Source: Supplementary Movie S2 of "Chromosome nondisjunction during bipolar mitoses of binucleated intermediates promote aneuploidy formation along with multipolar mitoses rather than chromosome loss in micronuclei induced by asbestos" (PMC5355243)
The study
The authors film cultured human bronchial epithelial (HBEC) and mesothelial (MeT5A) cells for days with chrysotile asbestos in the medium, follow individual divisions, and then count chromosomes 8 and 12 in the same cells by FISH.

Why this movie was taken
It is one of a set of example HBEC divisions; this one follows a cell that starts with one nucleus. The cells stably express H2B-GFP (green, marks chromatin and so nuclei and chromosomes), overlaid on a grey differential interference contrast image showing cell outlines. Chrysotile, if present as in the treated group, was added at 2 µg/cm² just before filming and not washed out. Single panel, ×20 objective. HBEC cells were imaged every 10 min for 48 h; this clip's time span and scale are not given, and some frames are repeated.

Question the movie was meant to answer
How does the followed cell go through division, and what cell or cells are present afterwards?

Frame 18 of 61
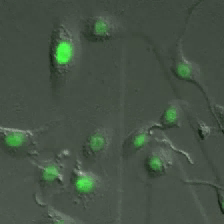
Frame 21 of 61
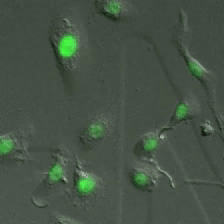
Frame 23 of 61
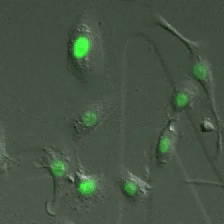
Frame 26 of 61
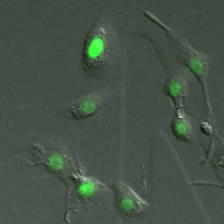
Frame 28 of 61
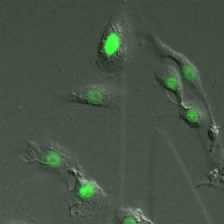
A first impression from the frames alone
The tethered daughters orbit each other in one direction through roughly two thirds of a turn. The notes record the pair's axis swinging at single steps but not the overall pattern. The direction from sister to leader turns the same way at nearly every distinct image: leader above and right of the sister (18), almost straight above (23-26), above left (28-30), left (33-35), below left (39), directly below (45-47). That is roughly 230 degrees, counterclockwise as displayed, with no clear reversal. The turning stops when the link becomes long and taut. Two independently wandering cells would be expected to reverse at times. Coherent rotation of cell pairs is known on small adhesive patterns; here nothing visible confines the cells except the link. Inference: a link of fixed length with opposed or side-stepping polarities could turn two migrating daughters into a rotor, and the turning could wind or kink the strand. Contacts with the elongated neighbour and the flat cell could also have steered each step.

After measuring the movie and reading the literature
One linked daughter pair turns while travelling
In one bronchial cell division that ends in re-fusion, the two daughters, joined by a bridge with asbestos across it, swing round each other by about 230 degrees in two hours without reversing while the pair crawls along a curved path; why they turn, and whether the bridge matters, is untested.

This is one pair, and the cause of its turning could not be tested: nobody cut the link, and no matched pair exists in the five other movies.

The observation holds. Tracking both daughter nuclei gives an axis that turns from 39 to 269 degrees between frames 18 and 47, net 230 degrees, with 12 of 12 steps in one direction. The distinct images match the paper's time stamps at one per ten minutes, so no raw frames are hidden and the turn lasts 120 minutes. A swap of the sisters would need jumps of 46 to 73 pixels against 12 to 24 observed.

'Orbit' overstates it. The pair's midpoint travels about 130 pixels, and rotation is 30% of the motion. The midpoint moves toward the leader in 12 of 12 steps, though travel along the axis is the largest component in only 6. Both cells curve counterclockwise, the sister on the wider path. I first read this as a leader towing its sister. A control weakened that: towing by the leader gives 151 to 171 degrees, towing by the sister gives 294 to 301, and the sister supplies 72% of the turning. Both cells migrate actively, first roughly in tandem, later side by side. A rotor component remains possible, since the cells move in opposite senses across the axis in 7 of 12 steps.

Chance is not excluded. Simulated tethered walkers keep one sign for twelve steps in 7 to 20% of runs, and reach 230 degrees in 0.15 to 7%, about 1% at the measured persistence. The case was hand-picked. Unlinked neighbours also make large turns, most of those measurable also counterclockwise, and the leader touches a neighbour at frames 26 to 30.

The turn does not recur: the s002 pair reverses, the s007 pair turns about 30 degrees the other way, and a long linked pair in s004 hardly turns.

The paper calls this division cytokinesis failure and marks asbestos across the bridge at 1:10 and 3:10, the frames that bound the turn. It prints nothing between them; passages searched and Supplementary Fig S2, which plots bridge duration, do not address rotation. The first reader's bare link therefore contains a fibre. The claim that turning stops because the link is taut is not supported: the axis stays fixed while the daughters draw together.

Tandem and rotating pairs are known in a model, rotation without confinement in colonies, and fibre-bridged daughters that re-fuse in other lines. What is left is a single real example that joins these. Many regressing, abscising and unlinked pairs, treated and untreated, would be needed to learn whether the bridge matters.

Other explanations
1) Two-cell rotor, opposed polarities (about 15%). For: rotation 30% of motion; opposite across-axis senses in 7 of 12 steps. Against: midpoint travels 132 px; the two cells' contributions are unequal (72/28), with across-axis velocities correlated at +0.71; absent before f18 and after f47. The rotor idea is not excluded as a component in f23-38.

2) Chance in independent persistent walkers held by a tether (about 25%). For: hand-picked single case; 12 of 12 same-sign steps occur in 7-20% of simulated pairs when windows are scanned. Against: a turn of 230 deg or more has P = 0.0015-0.074 depending on persistence and link length, 0.7-1.7% at the daughters' measured persistence; surrogates from real neighbour steps 0.25-2.5%, from only 4 long tracks. No correction for the choice of this movie.

3) Steering by neighbours (about 8% as sole cause). For: the leader contacts the elongated neighbour at f26-30; unlinked neighbours make turns up to 233 deg over a similar time, and 5 of 6 measurable neighbours have a net counterclockwise heading change in this window (one of them, +526, is jitter). That last count speaks for a shared tendency and was not tested further. Against: one neighbour turns the other way (-26), and sizes differ widely.

4) Artefact (under 2%): repeated frames, identity swap and stage drift excluded.

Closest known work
Nearest opened: PMC5161303 (passages read), a phase-field model of colliding cells. It reports 'chaining' (a pair migrating one behind the other), cell trains and 'persistently rotating pairs' at strong adhesion. Same: coupled pairs travel in tandem or rotate. Differs: simulated, confined to stripes, held by adhesion. What is left as new: one real, unconfined pair joined by a failed, fibre-containing division bridge.
PMC9943890 (passages read): unconfined rotation of T84 colonies, no preferred direction. Differs: colonies, not a linked pair.
PMC4891019 (passages read): chrysotile fibres in the intercellular bridge; daughters approach and fuse after hours. Same division outcome; no rotation in passages found.
PMC4910772 (passages read): long nanotubes bridge daughters and block cytokinesis; no rotation in passages found.
PMC4205601 (Camley 2014, cited by PMC5161303): persistent rotation on micropatterns; not available, not read.
PMC8700272 (abstract opening): leader-trailer cell pairs in Ciona; not opened.

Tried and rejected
Hidden reversals between repeats: rejected. Identity swap: rejected. 'No reversal' as evidence in itself: rejected, 7-20% of scanned simulations. Rotor on the spot: rejected as whole account. Leader passively towing sister: my own earlier reading, narrowed after the reversed control also turned the pair (294-301 deg) and the sister proved to do 72% of the turning. 'Stops because taut': not supported, axis fixed while the pair shortens f47-57. Winding of the strand: kinks are already there at f18, and the paper marks fibre there, so it cannot be read. Automated s004 axis unreliable after about frame 48, where blobs merge. Most literature searches for tethered or unconfined pair rotation returned irrelevant hits, so absence from print is weakly tested.

